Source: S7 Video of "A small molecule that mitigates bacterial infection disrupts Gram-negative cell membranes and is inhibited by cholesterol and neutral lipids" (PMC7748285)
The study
The authors study JD1, a lipophilic small molecule picked from a screen for compounds that lower the amount of Salmonella Typhimurium inside macrophages. They ask how it acts on bacteria and how host cells tolerate it.

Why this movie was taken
It belongs to a dose series (0.25 to 64 µM, plus a DMSO solvent control) testing JD1 on mammalian cells; this is the lowest dose, 0.25 µM. The cells are RAW 264.7 mouse macrophage-like cells; no infection is described for this assay. Red is Nile red, a lipophilic dye that fluoresces in membranes, kept at low concentration in the medium. The grey background appears to be a transmitted-light image, though the paper does not say so. Single panel; fluorescence was collected as five z-images over 15 µm and projected. One frame per hour; the printed clock runs from 0 to 16 hours. The meaning of the printed "D13" is not explained. Scale bar 20 µm.

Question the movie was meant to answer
At this dose, do the macrophages' membrane staining, shape, number or survival change over time, and if so, when and how?

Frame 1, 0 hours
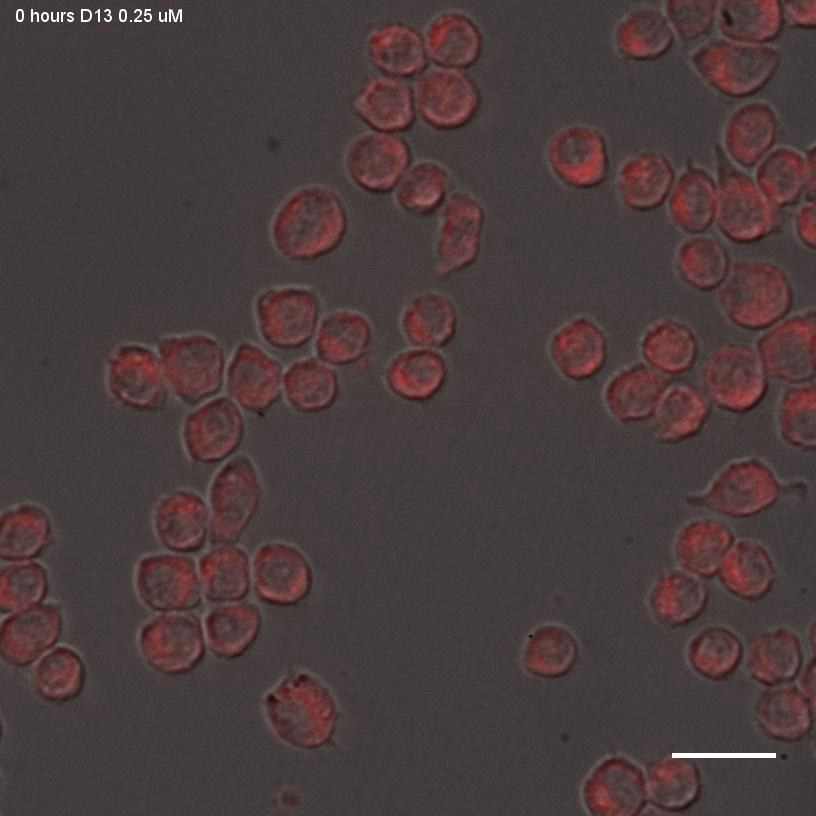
RAW 264.7 cells are adherent, dividing macrophage-like cells that constantly remodel their membranes: the plasma membrane ruffles and is taken in by endocytosis, while the ER and Golgi replace lipid and some is stored in droplets. Nile red partitions into all of these, so it reports total lipid-rich membrane rather than one organelle, and it does not by itself distinguish live from dead cells. JD1 is lipophilic and could enter the same membranes. The experiment asks whether 0.25 µM is enough to disturb them, which might appear as swelling, blebbing, redistributed dye, detachment or failure to multiply.

At the start the population looks intact. Nile red fills the cytoplasm and is weaker over a rounded central area, probably the nucleus. In several cells it concentrates on one side of that area, where the nucleus is probably off-centre and ER, Golgi or lipid stores are packed. Most cells are compact, about 10–13 µm across, and sit in small groups, some of which may be descendants of recent divisions. Most seem weakly spread, though one has extended processes from opposite ends and a few others are angular or tapered. One larger cell has a rough, dark-spotted edge, perhaps ruffles or vacuoles; this heterogeneity is the baseline for later changes.

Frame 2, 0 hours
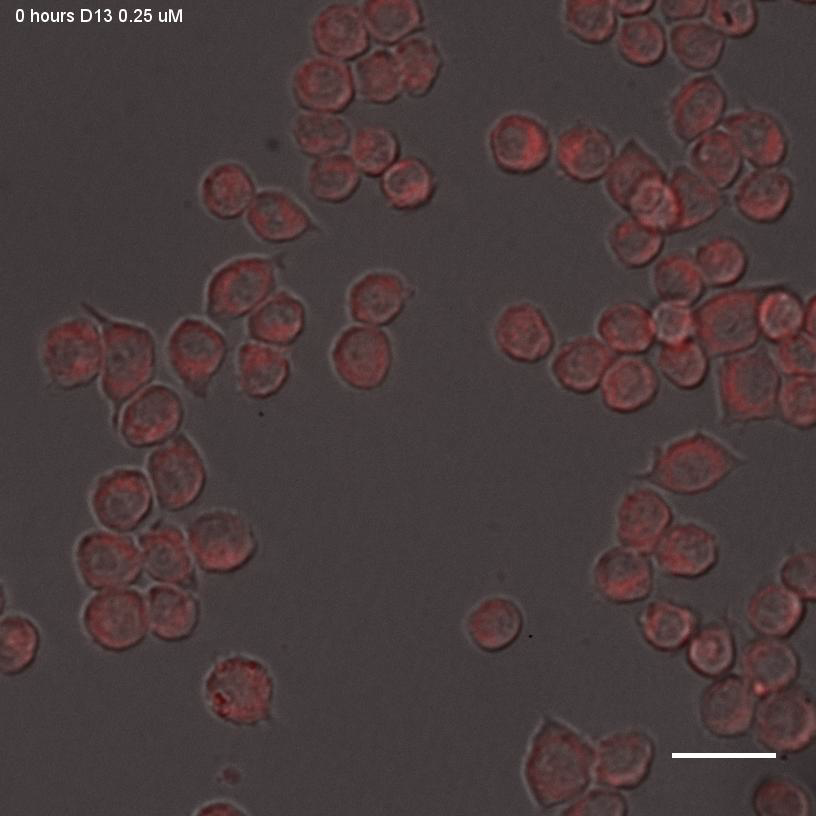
The macrophages are already dividing briskly, with no sign yet that 0.25 µM JD1 is harming them. Allowing for a shared shift of the field, which is not migration, at least four large cells have been replaced by pairs: the one near the tapered cell, two in the small group above it, and one in the crowded group, where a second probably does the same. No cleavage furrow was caught. The printed clock still reads 0 hours, but frames are hourly and this much division fits about an hour.

Several cells have become angular or send out tapered processes, while the strongly bipolar cell has shortened its long extensions and the tapered cell has rounded up. Actin remodelling and changing adhesion probably drive these opposite changes. Three small, round cells now overlap neighbours, perhaps after division or weak attachment; overlap alone does not show engulfment.

Nile red still surrounds a weaker nuclear area. It is about one-sixth dimmer per cell area, but a similar drop occurs at 0.5 and 64 µM, so dye settling or bleaching is likelier than a dose effect. The rough, dark-spotted cell persists.

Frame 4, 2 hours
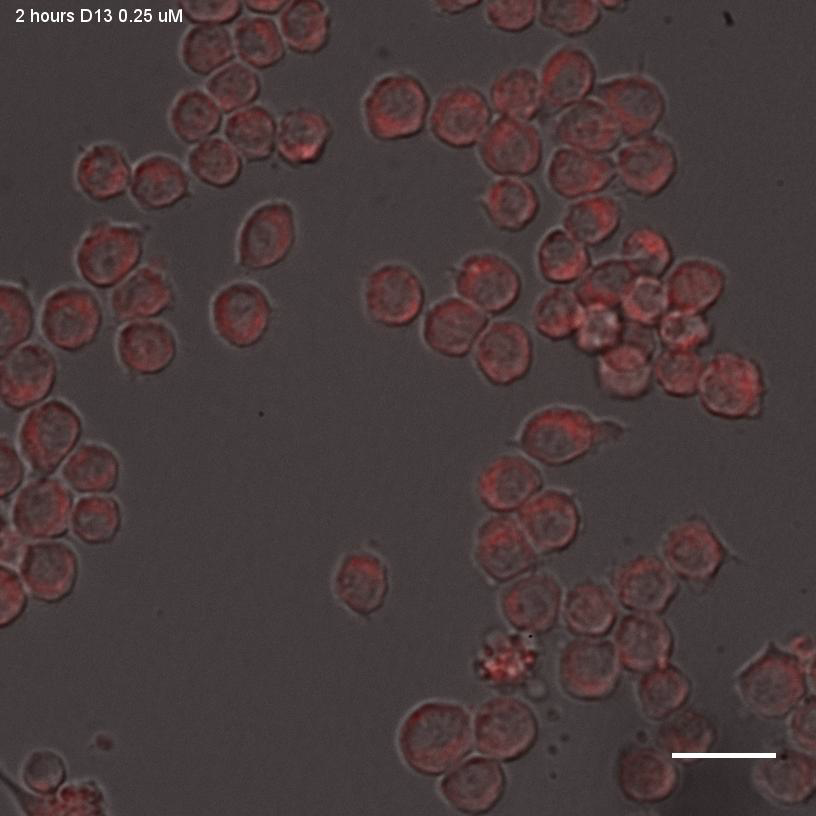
One macrophage has broken up in a way that looks like apoptosis. The rough, dark-spotted cell sheds a ring of small blebs and fragments while Nile red gathers into coarse spots. The earlier reading of ruffles or vacuoles now looks wrong; it was probably already dying at the start. Caspase-driven cleavage of the cytoskeleton would explain the blebbing. By 2 hours the cell has left its place, and a similar fragmented body sits in a former gap about 75 µm away. It is probably the same corpse, detached and drifting, though the journey was not caught. No engulfment is visible. A second cell with spotted dye at the field edge is cropped and ambiguous.

The survivors keep dividing: at the edge of the opposite colony, one large cell gives way to two smaller neighbours in the second hour. They keep their perinuclear Nile red and stay active. A touching pair separates, one partner elongating, and the spindle-shaped cell extends a blunt lobe from one end. Small, round cells still overlap neighbours in the crowded group. Isolated death is common in such cultures, so blaming JD1 would require the DMSO control.

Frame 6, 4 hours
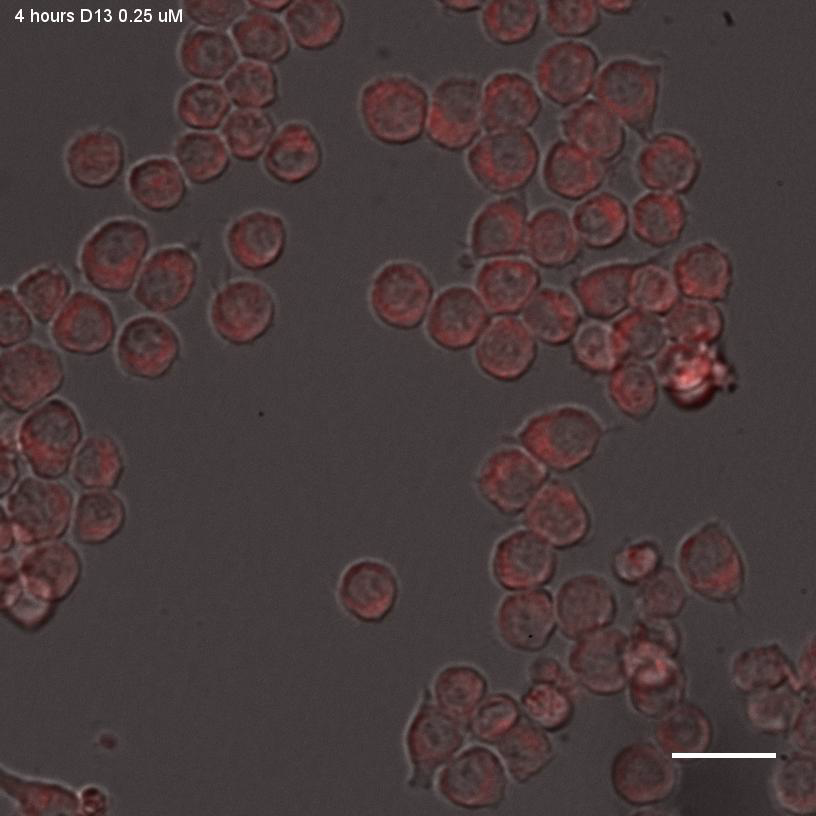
The culture is multiplying while a second cell appears to start dying. In the trio beside the earlier corpse, the largest cell gives way to two smaller ones; a second member then seems to do the same, leaving five cells from three. A large angular cell near the field edge also becomes a pair late in the interval. Cytokinesis itself was missed, but such replacements argue that 0.25 µM JD1 has not blocked proliferation.

At the margin of the crowded group, a large cell that looked intact one frame earlier is gone, replaced by a compact, highly refractile body with intense Nile red and blebs along one side, overlapping a neighbour. This cell has probably contracted and lifted off during apoptosis; a corpse drifting in is possible. Shrinkage would concentrate its membranes and brighten the dye.

The earlier fragments first lodge against living cells; a small granular body then occupies that spot, so compaction or uptake remains unresolved. Most survivors keep perinuclear Nile red, and the spindle-shaped cell withdraws its blunt lobe.

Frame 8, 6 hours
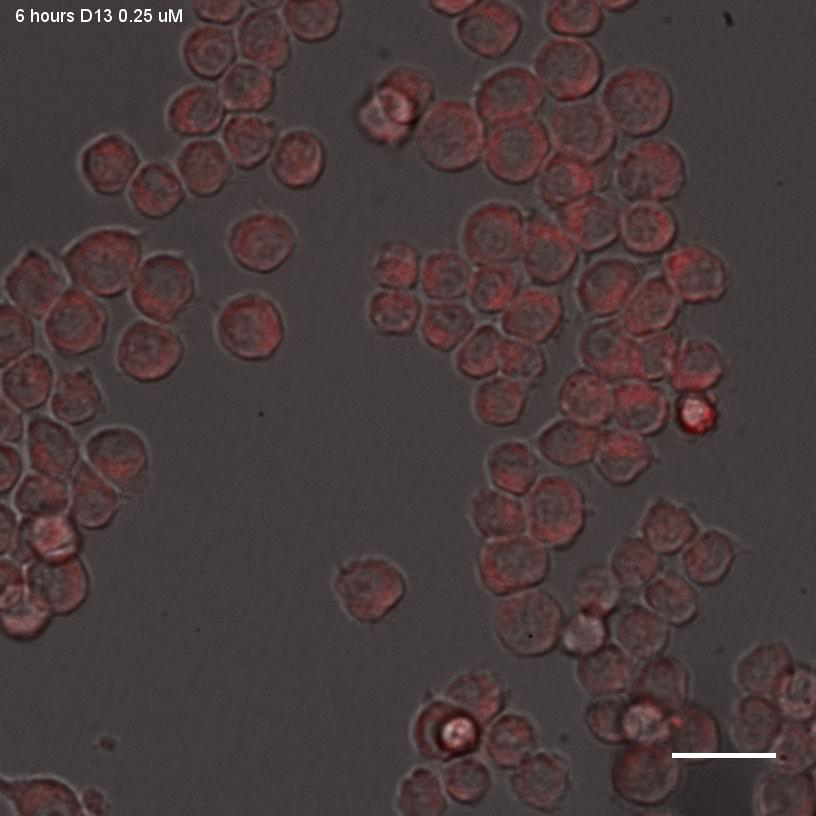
The macrophages have entered a burst of proliferation. In the group of five beside the crowded cluster, four cells give way to pairs, making nine. Such close timing suggests that these neighbours are recent relatives still roughly in step in the cell cycle. Just below, a tapered cell withdraws its points, rounds up and is replaced by two cells, consistent with the loss of adhesion and cortical tension of mitotic rounding. Cytokinesis itself again falls between frames. The smaller daughters keep perinuclear Nile red, so membrane supply still appears to support growth at 0.25 µM.

The second dying cell loses its visible blebs and condenses to a smooth body about 8 µm wide, with intense dye, strengthening the apoptosis reading. The granular remains beside the lower group fragment into intensely stained bodies; a bright sphere then sits within a dark rim over a neighbouring macrophage. This might be a corpse being engulfed, though projection cannot separate inside from on top. Death remains sporadic and is outpaced by division.

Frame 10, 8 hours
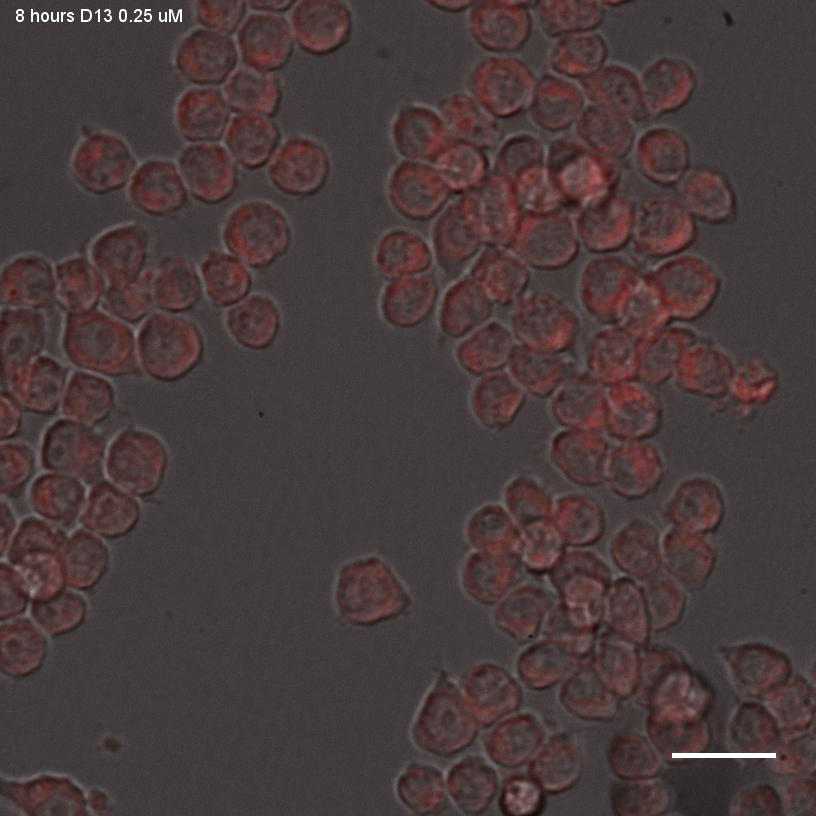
The division burst has spread to the cluster beside the nine recent daughters. Most of its large, rounded cells give way to roughly twice as many smaller ones within the first hour. The large cells of the adjoining column do much the same, and one of two isolated cells becomes a pair. Each neighbourhood divides nearly together, supporting shared ancestry. The added daughters crowd and partly stack, a sign of limited space rather than damage. A lone cell rounds up, then turns angular without dividing, so rounding alone does not mean mitosis. Perinuclear Nile red persists.

The condensed corpse first becomes less refractile, then ragged and irregular, shedding fragments while touching a living neighbour. This fits secondary necrosis, when an uncleared apoptotic cell loses membrane integrity, although Nile red cannot test for leakage. What is probably the same bright sphere has left the macrophage it overlapped and now lies about 17 µm away, so the earlier suggestion of engulfment looks wrong; it probably rested on top.

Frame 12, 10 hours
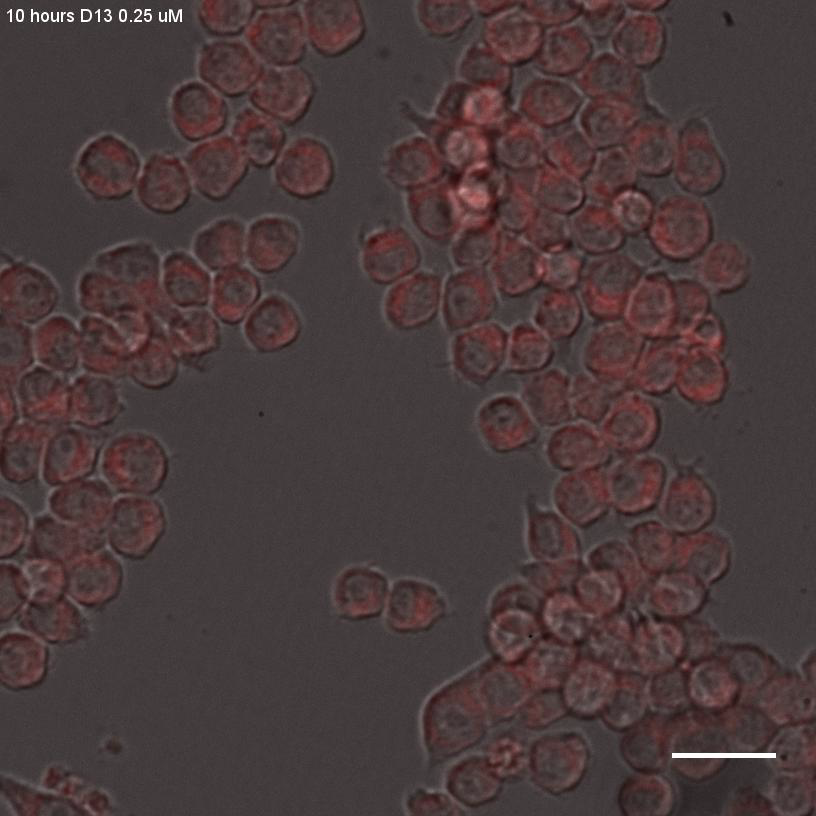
Division continues and now reaches cells outside the crowded clusters. The isolated angular macrophage becomes two smaller cells within the first hour and they remain close, so last interval's rounding without division may only have been premature to judge. Across the gap, the large cell at the group's tip becomes a pair in the second hour, and its two large neighbours appear to give way to smaller cells in turn. The upper and lower clusters crowd further, with several bright, round cells lying over others, probably weakly attached cells or recent daughters displaced by lack of space. Perinuclear Nile red persists in most cells.

Death stays local. The bright sphere is replaced by a coarse granular body between two macrophages, probably the same corpse fragmenting. The ragged corpse leaves the cluster's edge; a small, intensely stained body now sits between nearby cells, so it may have been captured, but uptake is unproven. At the field edge, granular bodies against a flattened macrophage increase from one to a short chain. This cell keeps a smooth outline and a clear nucleus, so the bodies are probably debris caught on its surface rather than its own blebs.

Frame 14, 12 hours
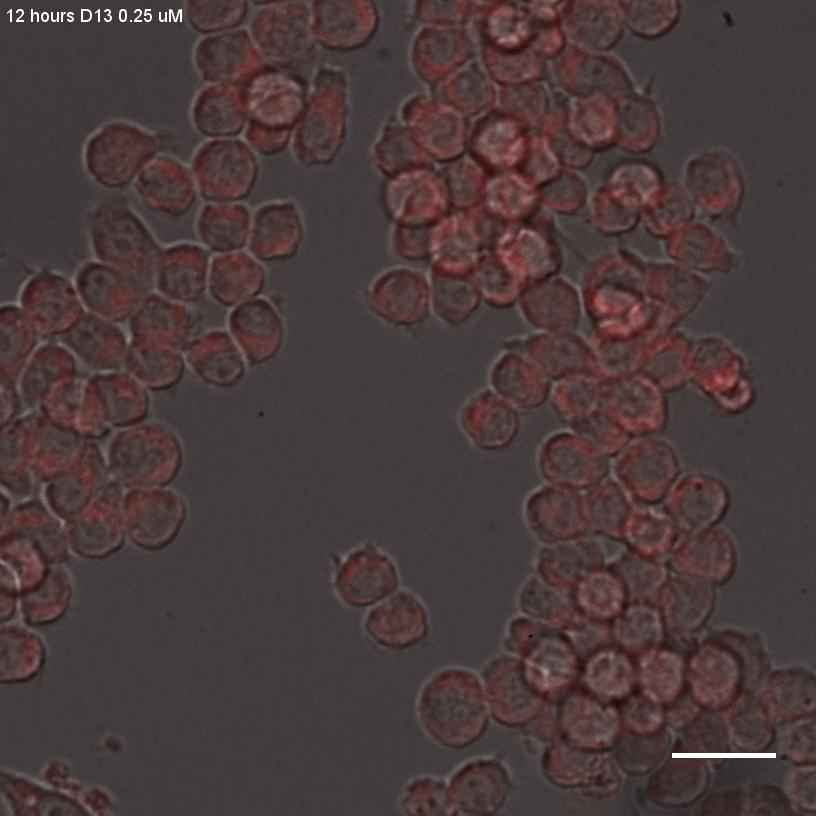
The macrophages are now gathering into mounds. In the upper and lower clusters, more refractile, round cells lie over their neighbours by 12 hours, and the upper cluster draws inward, opening a gap on one flank with thin strands apparently stretched across it. Cell-cell attachment and actomyosin contraction probably pull relatives together while weakly attached cells are squeezed upward; some of the round cells may instead be rounded for mitosis. Brightening from stacked membrane should not be read as a JD1 effect.

Division looks sparser. Beside the gap, one large cell appears to give way to two partly stacked smaller ones in the second hour. The flattened cell at the lower cluster's tip rounds up to about 14 µm, perhaps before mitosis, but has not divided; the isolated pair only pivots.

The granular corpse comes to lie on one macrophage's margin and then shifts around it, which fits surface attachment better than completed uptake. Small, intensely stained bodies along the upper group's outer edge may be remains of the ragged corpse, or folded, overlapping cells. At the field edge, the flattened macrophage still shows a nucleus and an intact outline beside the granular bodies, so it looks alive. Most cells keep perinuclear Nile red.

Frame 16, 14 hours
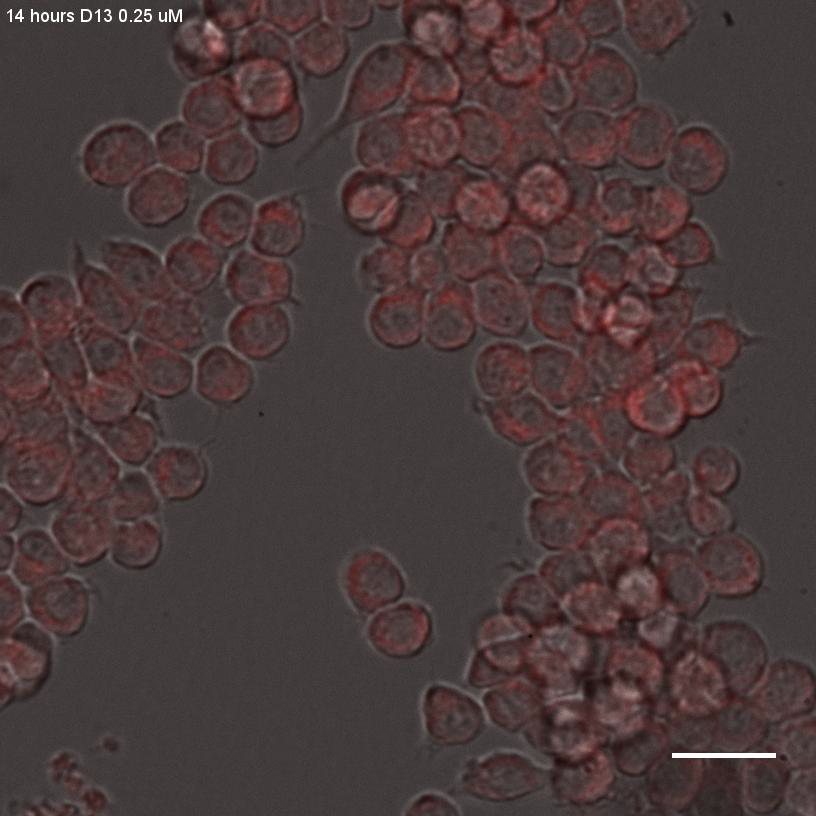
The upper mound has partly spread back out. It first keeps several round, refractile cells on top; in the second hour fewer remain and the flank gap largely closes. Regained adhesion and crawling probably let some squeezed-up cells find substrate again, which argues against general drug-induced detachment. The lower cluster stacks further.

Division continues among the other groups. Two large neighbours at the edge of the opposite colony give way to smaller pairs, one in each hour, and a large cell in the small group above does the same. The rounded 14 µm cell is replaced by a smaller, angular one, suggesting division, though its sister is lost in the crowd.

A macrophage at the upper mound's edge now trails a process about 13 µm long toward where a cell sat an hour earlier, so it has probably crossed the gap. On the outer edge, a small ring-like body still clings to a living cell in the first hour, then disappears, leaving smooth, round cells; it may have been debris that was lost or taken up. At the field edge, the flattened macrophage is intact, with a nucleus, in the first hour, then gives way to a lumpy rim at the border beside the old granular bodies. It may have retracted, left or broken up. Nile red stays perinuclear in most cells.

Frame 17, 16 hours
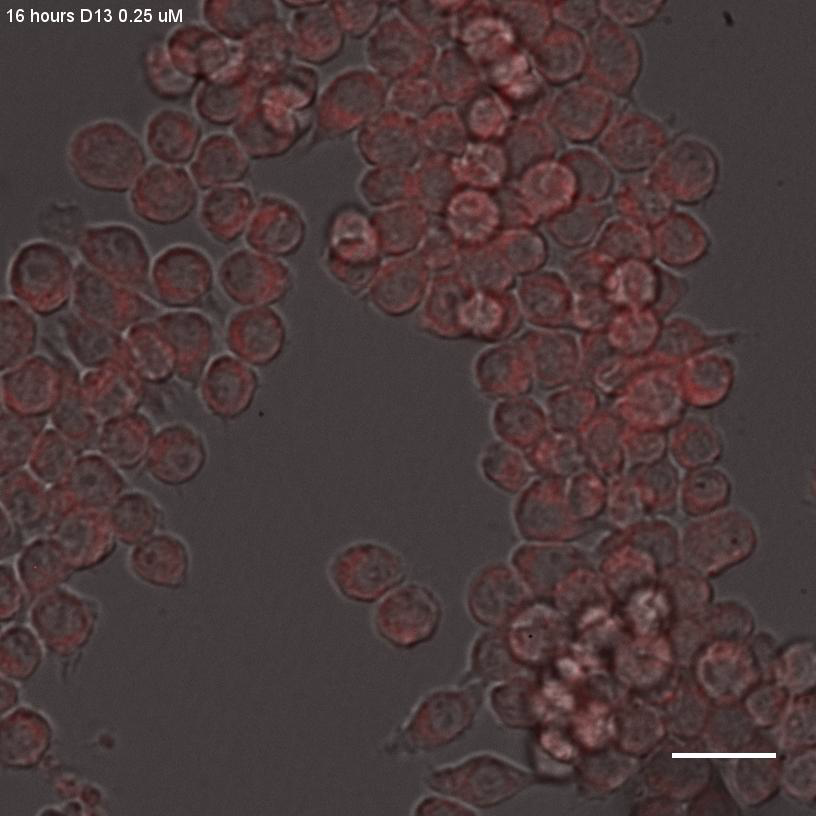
At 16 hours the population remains adherent and crowded. Somewhat more macrophages sit on top in the upper cluster again, while the lower mound breaks up optically into more small refractile bodies, some only about 7 µm wide. Most are probably small cells squeezed upward, although condensed dying cells could be hidden among them. At this mound's tip, the angular cell tapers and its spindle-shaped neighbour lengthens, so adhesion and polarised spreading still work.

The macrophage that had probably crossed the gap draws back about 7 µm along its process, which shortens from about 13 to 4 µm, and it now touches the opposite group. The process was probably still anchored there, so its shortening pulled the body back. In the neck between clusters, smaller cells replace some larger ones, suggesting further division. The isolated pair pivots but stays two.

Granular remains at the field edge persist uncleared, now beside a newly arrived round cell, and a pale body with little Nile red beside the opposite colony may be a corpse remnant. Perinuclear dye persists in most cells. Over 16 hours, proliferation outpaces scattered death, with no culture-wide membrane disruption visible at 0.25 µM; a subtle effect needs the DMSO comparison.

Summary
RAW 264.7 macrophages are adherent, proliferating cells. Nile red reports their total lipid-rich membrane, which stays concentrated around the nucleus as the cells spread, move and divide. At clock 0 the population is mostly compact and in small groups, with one rough, dark-spotted cell probably already dying. A fragmented body, probably that cell, appears at 2 hours. A second cell shrinks and blebs by 4 hours, condenses by 6 and becomes ragged by 8, consistent with apoptosis followed by secondary necrosis.

Meanwhile, large cells give way to smaller pairs throughout, with at least four replacements between the first two frames and bursts from 4 to 8 hours, although no cleavage furrow was clearly caught. Growing numbers fill the gaps and crowd the clusters. By 12 hours many round cells sit on neighbours; the upper mound partly flattens by 14 hours, while the lower one stacks further. Cells at the margins still extend processes and move. Debris persists at one field edge against a macrophage that keeps a nucleus and smooth outline until it disappears late in the 12–14 hour interval.

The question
The movie answers this partly. At 0.25 µM, Nile red shows no culture-wide redistribution, and general swelling, blebbing or detachment is absent. Dye intensity per cell area drops about one-sixth between the first two frames, but similarly at 0.5 and 64 µM, so this is probably not a dose effect. Shape changes are local and often reversible. The area covered by cells rises from about 32% of the field at 2 hours to 53% at 16; the field shift makes clock 0 a poor baseline. Death is sporadic at 2–8 hours, with one unresolved disappearance at the field edge later. The 2-, 8- and 12-hour frames show this best. For contrast, in the 64 µM movie of the same series most cells become granular, faint-edged remnants within about 2–3 hours and never multiply, while 0.5 µM looks much like 0.25 µM. At 16 hours, small refractile bodies in the lower mound could hide further deaths, and stacking complicates intensity comparisons. Without a matched DMSO movie, a viability dye and counts, subtle toxicity, slowed growth or a modest staining change cannot be excluded.

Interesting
1. Divisions occur from the first hour, but several neighbourhoods divide nearly together, in separate bursts at 4–8 hours. Shared ancestry could keep relatives in step, or local contact could time division. I am moderately sure of the clustering, less of its cause. Lineage tracking with a FUCCI cell-cycle reporter, tested against shuffled positions, would separate these.

2. Corpses and debris persist for hours beside phagocytic cells. At the field edge, granular bodies lie against a living macrophage without visible uptake. Clearance may be inefficient here, or JD1 might affect it. Persistence is clear there, but corpse identities and failed engulfment are uncertain. Annexin V, a membrane-impermeant DNA dye and pH-sensitive corpse labelling, with DMSO controls, would test uptake and secondary necrosis.

3. Cells pile up as the clusters crowd, and the upper one partly relaxes at 12–14 hours while the lower keeps stacking. This could reflect a shifting balance between cell-cell attachment, contractility and substrate adhesion, with some cells merely rounded for mitosis. I am confident of the stacking, less of the modest relaxation, and only speculating on mechanism. Confocal stacks at shorter intervals, different seeding densities and myosin or integrin inhibition would test it.

